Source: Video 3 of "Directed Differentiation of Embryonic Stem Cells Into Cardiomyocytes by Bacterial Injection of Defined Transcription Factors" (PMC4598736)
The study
The authors use a weakened strain of the bacterium Pseudomonas aeruginosa to inject three heart-development transcription factors (Gata4, Mef2c and Tbx5, together GMT) as proteins into mouse embryonic stem cells, and test what this does to their differentiation. The cells are grown as embryoid bodies (EBs), aggregates that are plated on gelatin-coated wells on day 2.

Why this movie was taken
It is a live view of part of a 12-day-old EB that received three rounds of GMT delivery (days 5, 7 and 9). Video 1 shows an EB differentiating spontaneously, and Video 2 another GMT-treated EB. The mouse stem-cell line carries GFP under the α-cardiac myosin heavy chain promoter (αMHC-GFP), so green reports activity of this cardiomyocyte promoter. Single panel, inverted microscope: the recording starts in bright field (yellow-brown) and is switched to GFP fluorescence (green on dark), so that change is made by the operator. Scale bar 200 µm. No clock is printed; the frame interval and playback speed of this file are not certain. The corner text is a screen-recorder watermark.

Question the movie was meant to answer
Do cells in this treated EB move, and if so, in what pattern and where relative to the GFP signal?

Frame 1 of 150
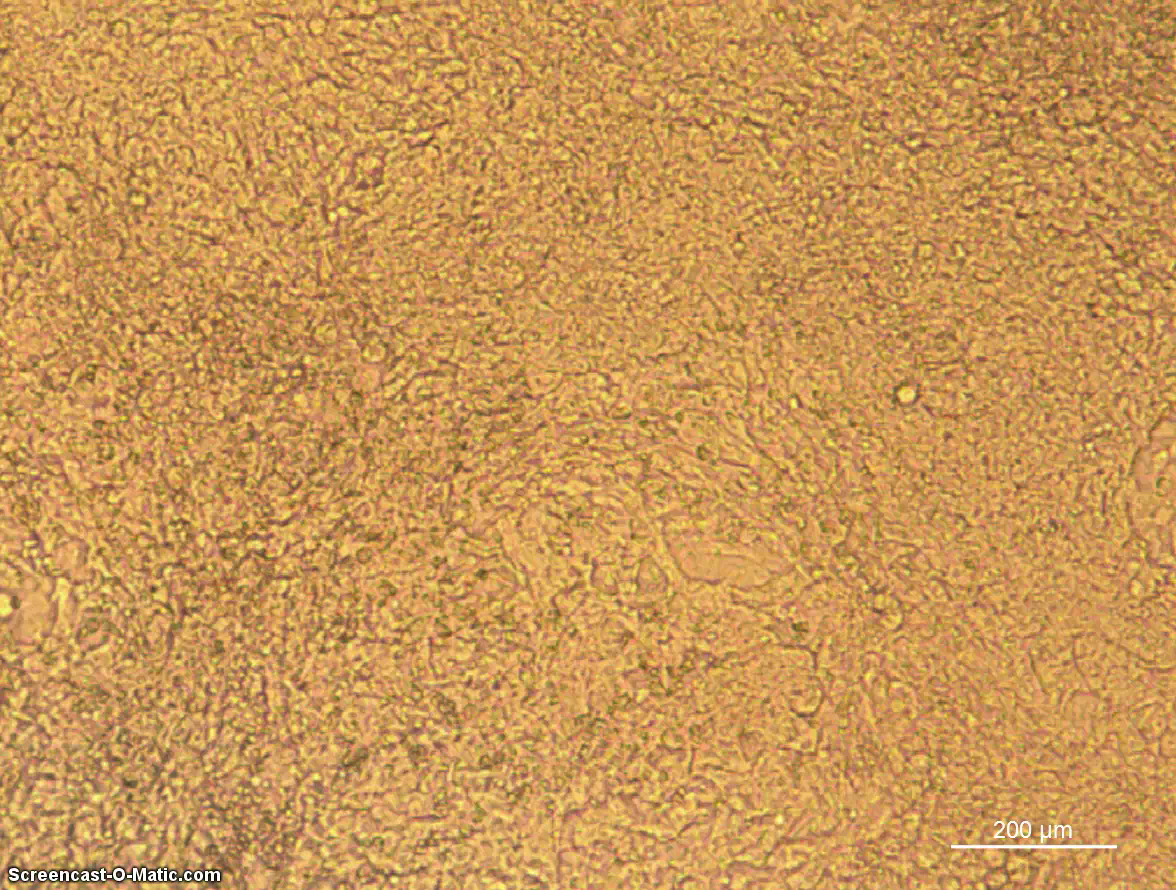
This embryoid body has, by day 12, spread over its gelatin-coated well as a crowded tissue in which stem-cell descendants have probably taken several fates. The cells form a continuous carpet across the field, darker where they are probably piled more thickly. Around smoother patches, which may be flat, well-spread cells or thin spots, elongated cells line up in curved tracts; a few round, refractile cells look loosely attached and may be dying.

The bacteria injected Gata4, Mef2c and Tbx5 as ready-made proteins on days 5, 7 and 9. From other work, these factors cooperate at cardiac gene enhancers, and injected protein lasts only hours to days, so any cardiac state on day 12 should depend on the cells' own gene network. Cells that activate the α-myosin heavy chain promoter make GFP, marking them as cardiomyocytes. Such cells typically beat when spontaneous depolarization admits calcium, releases more from internal stores and drives myosin along actin; gap junctions pass the excitation on, so coupled cells contract together.

Bright-field contrast cannot identify cardiomyocytes here, and a single frame cannot show beating. The test is whether cells move rhythmically, whether separate areas keep time, and whether motion coincides with reporter activity.

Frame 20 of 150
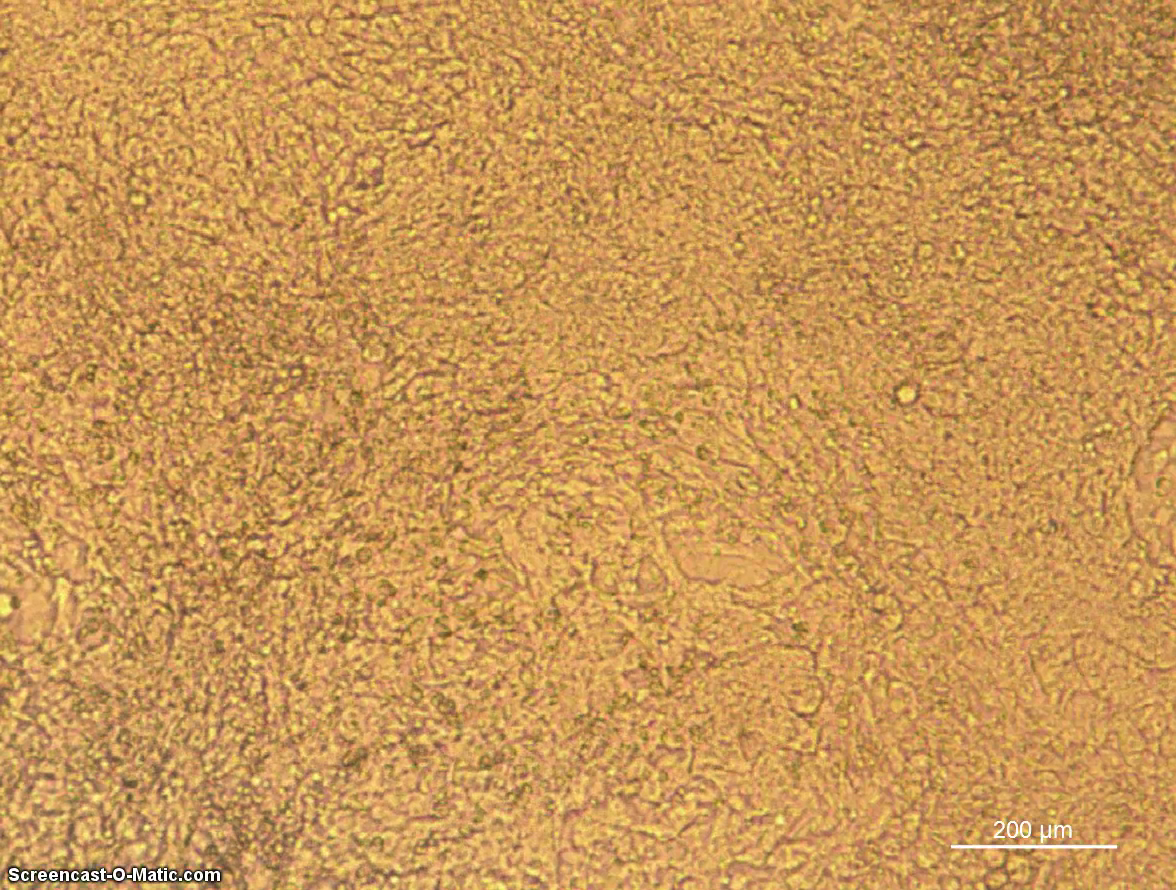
The tissue twitches once in this interval, and nearly the whole field takes part. Cells toward the left edge shift first, by frame 5; by frame 7 cells across the carpet are displaced, typically by about 2 µm and by up to 6 or 7 µm near the right edge. They converge on several broad patches while the ground between is slightly stretched. By frame 9 most have recoiled, with the right side lagging, and by frame 11 all are back.

A quick, directed move with full recovery fits contraction rather than crawling, which would leave cells displaced. A calcium rise probably engaged myosin, and the sheet sprang back as calcium was pumped away and stretched neighbours and matrix recoiled. The oval patch and the round refractile cell shift by only about 1 µm or less, so they are probably carried passively. The left-to-right order suggests that excitation spreads from cell to cell, probably through gap junctions.

One episode cannot establish rhythm. A repeat in the same pattern would make this beating; the reporter has not yet been viewed.

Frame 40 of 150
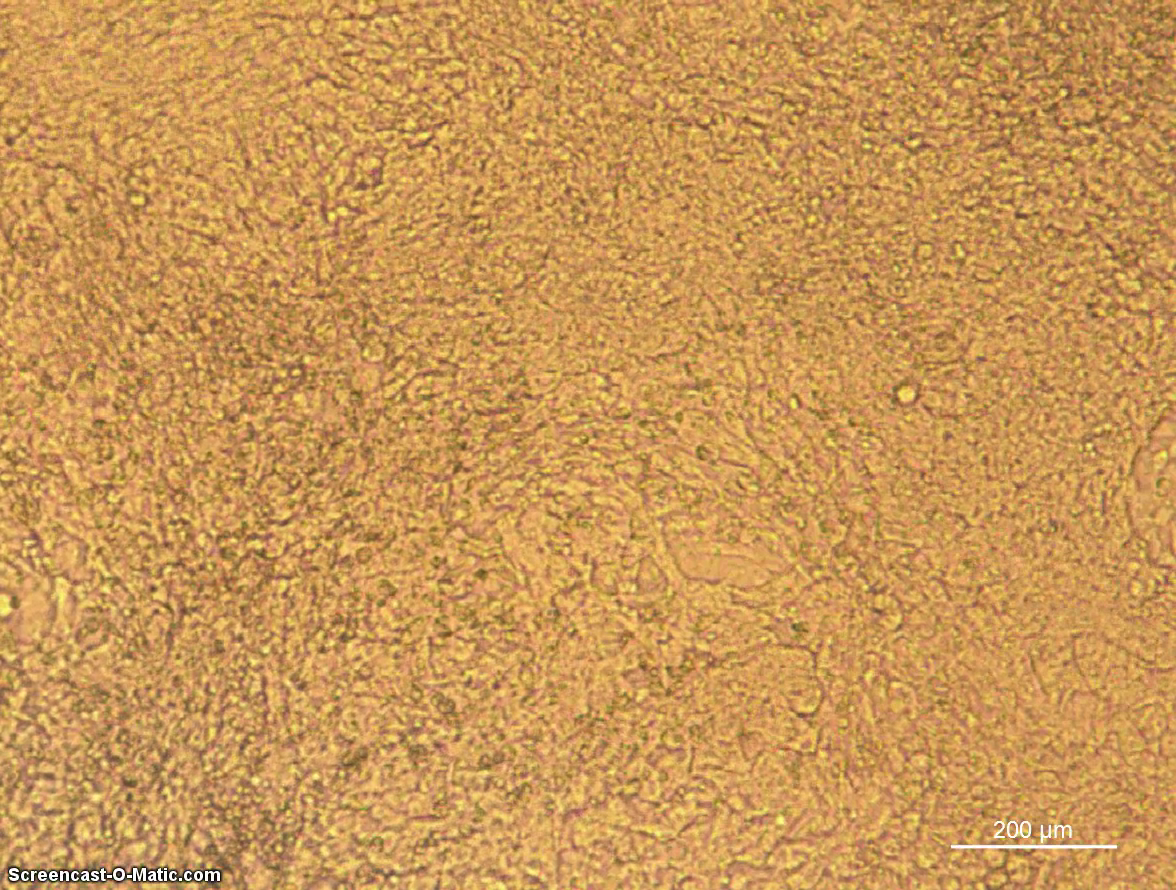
The tissue contracts a second time and begins a third, so it is beating. Cells toward the left edge start to move at frame 22, the whole carpet is drawn in by frame 24, and most of it has recoiled by frame 29. The same cells move by the same few micrometres in the same directions as in the first twitch, which periodic image compression would not produce. At frame 40 the third beat has only begun: cells toward the left edge are displaced by 1 to 2 µm while the centre and right are almost at rest.

Onsets at frames 5, 22 and 40 put the beats 17 to 18 frames apart, as expected if a group of cells depolarizes spontaneously at a steady pace. The left leads each time, and the right edge is last to recoil at frame 26, so contraction probably follows an excitation wave that crosses the field from a pacemaker near or beyond the left edge.

The cells return to their places, so there is no stage drift or sustained crawling. Bright field still cannot show which cells have αMHC promoter activity.

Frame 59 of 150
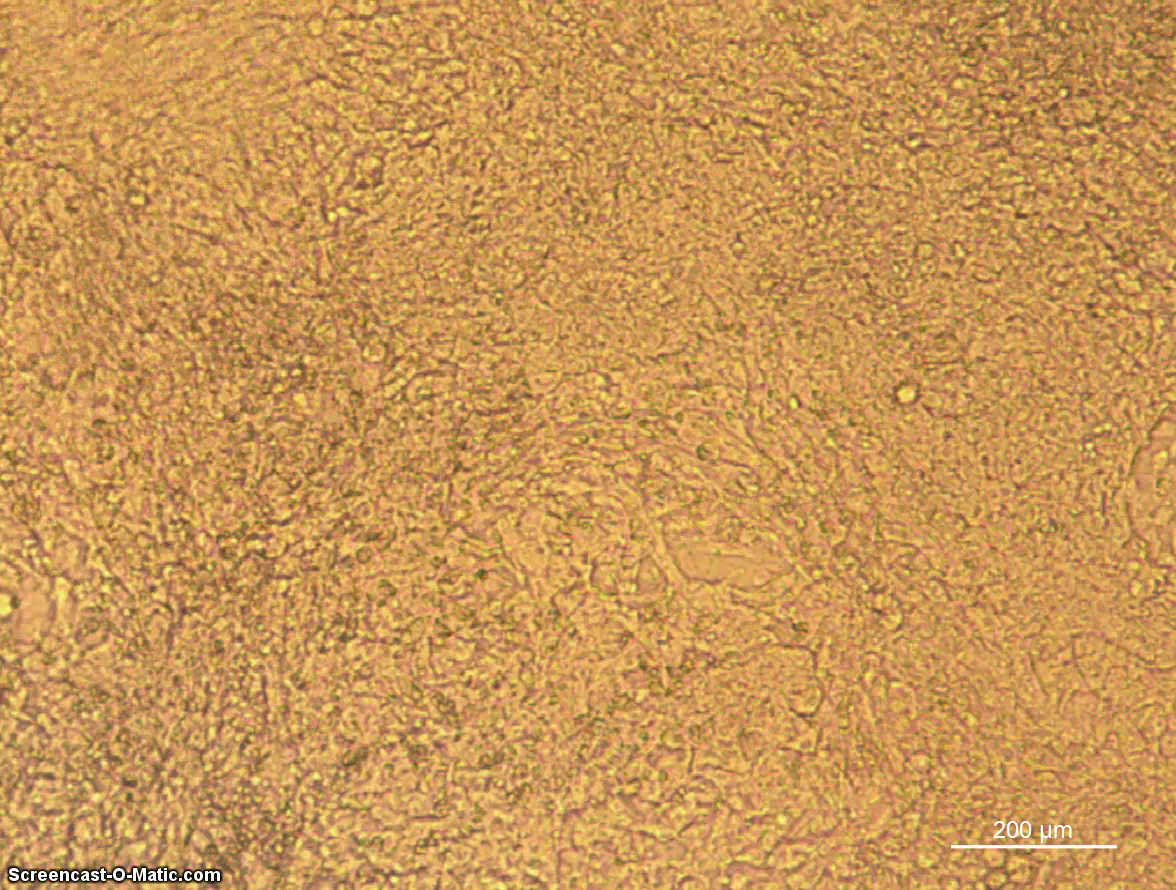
The carpet completes its third beat, rests, and starts a fourth, keeping the pace set earlier. The contraction that began toward the left at frame 40 fills the field by frame 42, lingers near the right edge at frame 45 and is gone by frame 47. Cells then stay at rest until the left side moves again at frame 58, 18 frames after the previous onset. Quiet phases outlast the movement, as in a pacemaker-driven tissue: calcium is cleared, the cells relax, and membrane potential drifts back toward threshold before they fire again.

At full contraction several patches of the carpet shrink while the smoother ground around the oval patch is stretched, so this ground is probably passive tissue pulled by contracting neighbours. At frame 59 the sheet beyond the oval patch is still at rest although the upper left is already moving, which shows that areas do not contract at exactly the same moment. Conduction from left to right is the simplest reason; separate pacemakers that happen to keep this order are less likely. αMHC promoter activity remains unseen.

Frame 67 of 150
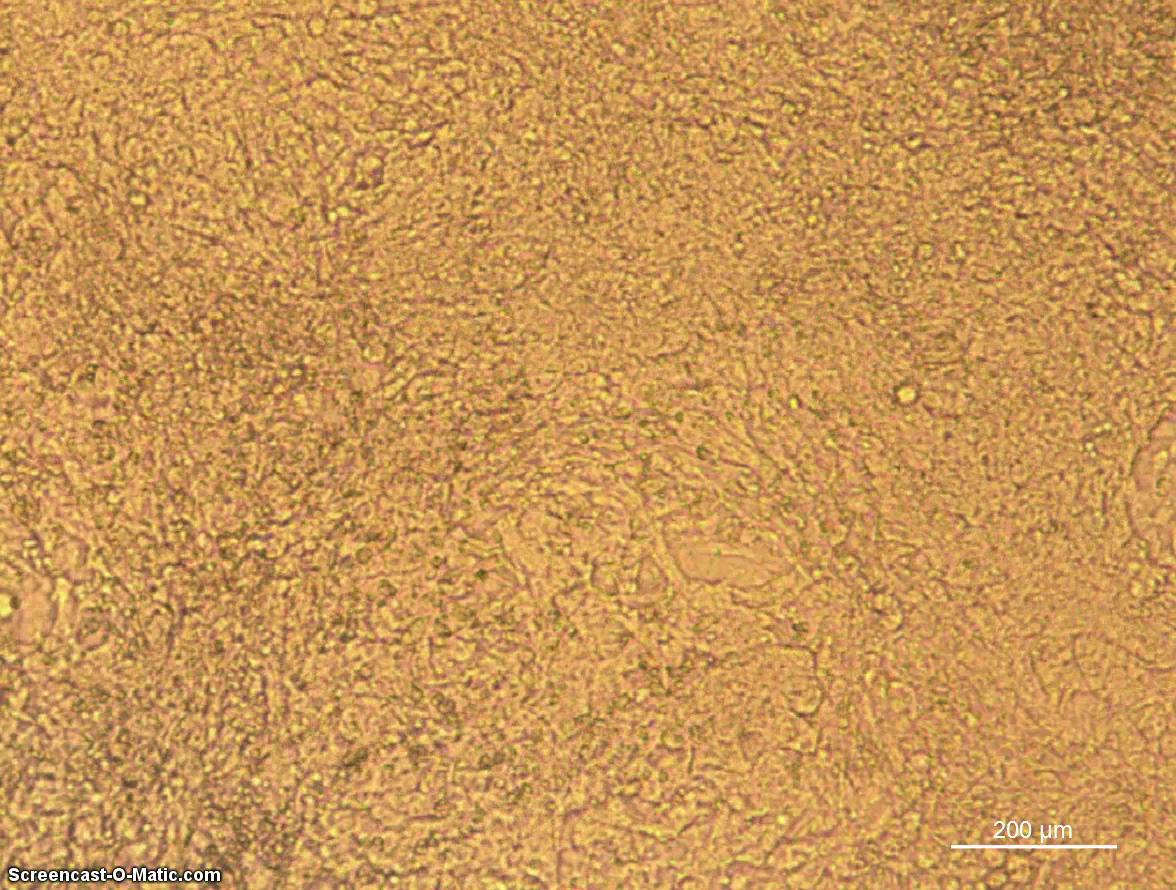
The fourth beat spreads from the left side, where it had begun by frame 59, to the whole field, and then the tissue enters another quiet phase. By frame 60 cells across the centre and right are drawn in as well, by as much as 7 µm near the right edge. At frame 63 the left has recoiled while the right edge is still displaced by about 3 µm; by frame 64 cells everywhere are back in place and stay there through frame 67. Relaxation therefore follows the same left-to-right order as contraction, as expected if each region shortens and relaxes in turn behind one excitation wave.

The cells return to the same arrangement, as calcium is pumped back into stores, myosin releases actin and the stretched surroundings pull the sheet to its resting shape. The denser tissue lower on the left also moves, by 1 to 3 µm, so the beat is not confined to the upper left. The screen recording repeats images for two or three frames at a time, so I would not read contraction length or conduction speed from this. Whether the moving cells have an active αMHC promoter remains unknown.

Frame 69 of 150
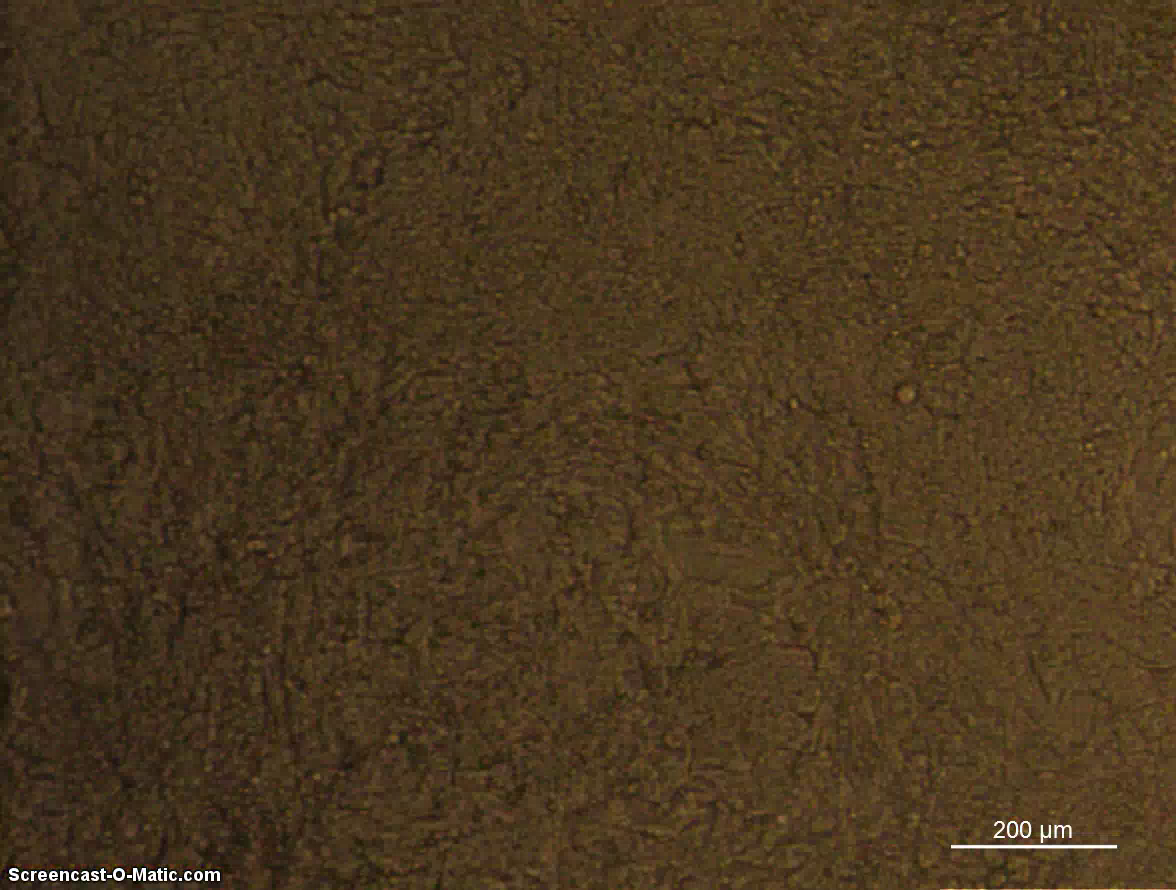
The embryoid body does not visibly change here: its cells keep the same arrangement through frame 68, consistent with the quiet phase between contractions. The darkening at frame 69 comes from the operator's switch in illumination, so the lost cell detail should not be counted as another twitch. The round refractile cell stays in place and the oval patch remains faintly recognisable, so this is still the same tissue.

αMHC promoter activity cannot be judged yet, because transmitted light still dominates. GFP made from this promoter would accumulate in the cell and typically persist for many hours, so it would report recent cardiac gene activity rather than each calcium rise. Contraction should therefore shift or deform labelled cells more than change how much GFP they hold. If the earlier pace of roughly 16 to 19 frames is real, the next episode would be due around frames 75 to 78, a useful test of whether reporter-positive cells move.

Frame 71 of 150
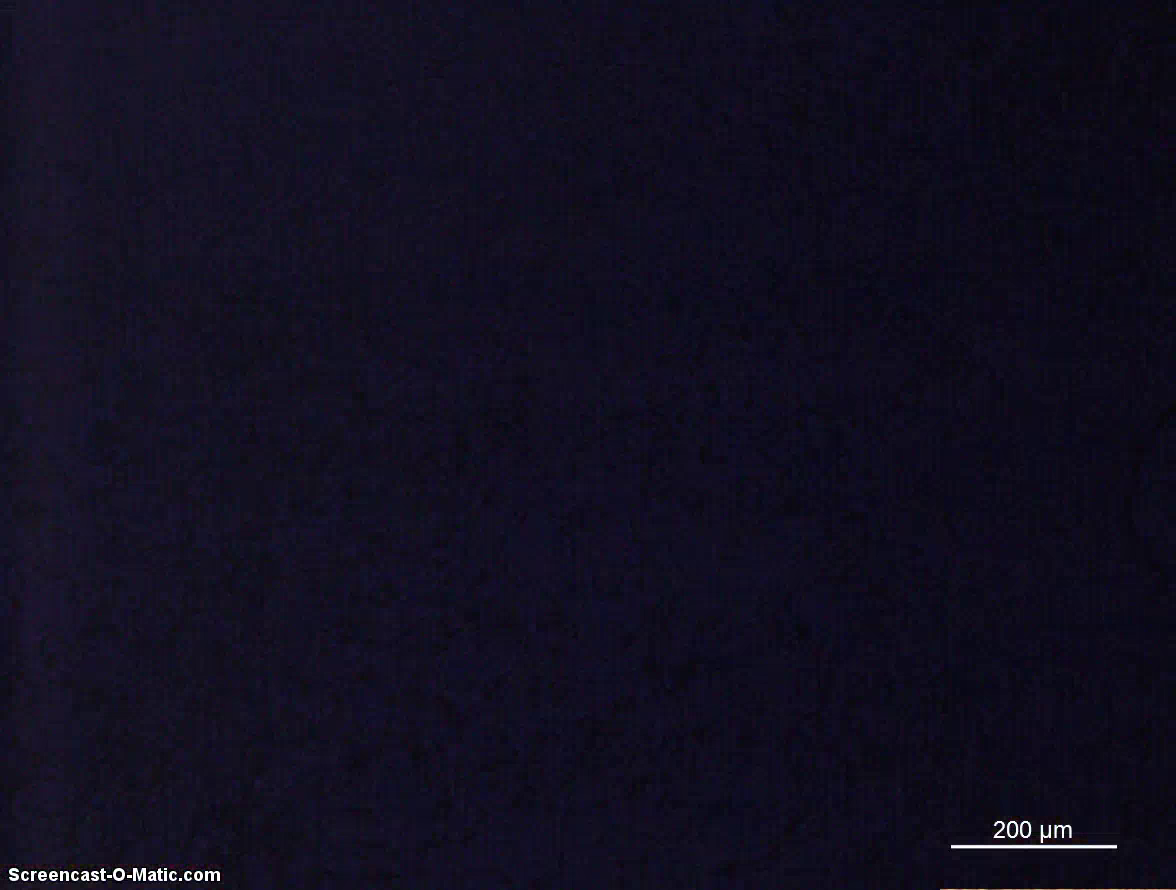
The embryoid body shows no biological change here: its cells hold the same resting arrangement through frame 70, including the round refractile cell and the oval patch, so the quiet phase probably continues at least that far. By frame 71 the operator has removed nearly all the transmitted light and only a trace of the tissue's texture is left, so neither contraction nor relaxation can be followed.

The darkness does not mean that the αMHC promoter is silent. No cell shows GFP above background, but the excitation light may not yet be on or the camera may not have adjusted, and GFP already made would not vanish within a frame. If cardiomyocytes are present, their membrane and calcium cycles should carry on unseen through the switch. The informative comparison will be whether reporter-positive cells appear in the patches that shrank with each beat, rather than in the stretched ground between them, and whether they move at the same pace.

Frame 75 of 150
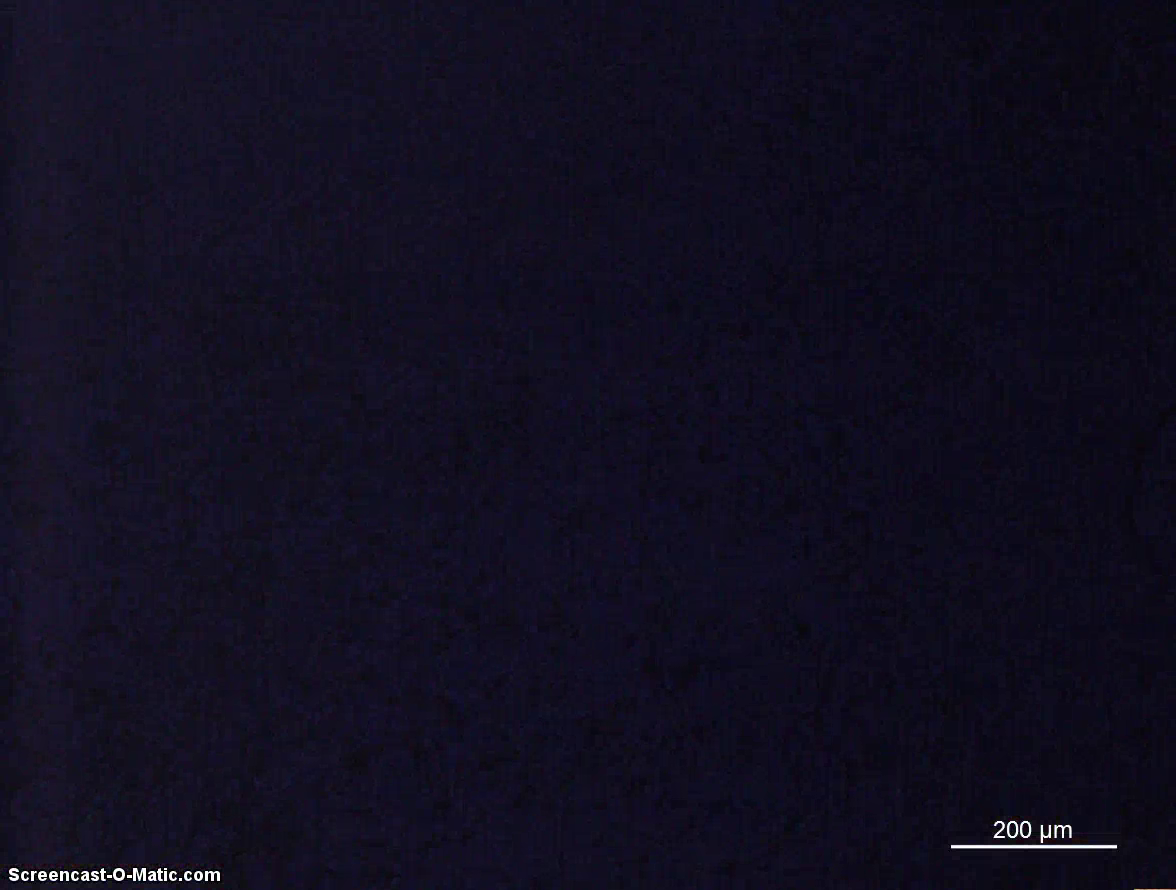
The embryoid body remains almost hidden from frame 71 to 75: a faint trace of the tissue's texture persists, but no cell with GFP rises above background. The trace is too weak to follow movement, so the interval tells us nothing about the tissue's beating or its αMHC promoter activity.

The next contraction was expected around frames 75 to 78, so the start of that window is already passing in the dark. If the pacemaker-like cells are still firing, a beat could begin here and leave no trace, and its absence from view should not be counted as a pause. Stable GFP in any cardiomyocytes would still be present, awaiting excitation light. Once labelled cells can be seen, their own displacement will show whether the rhythm has kept its phase through the operator's switch.

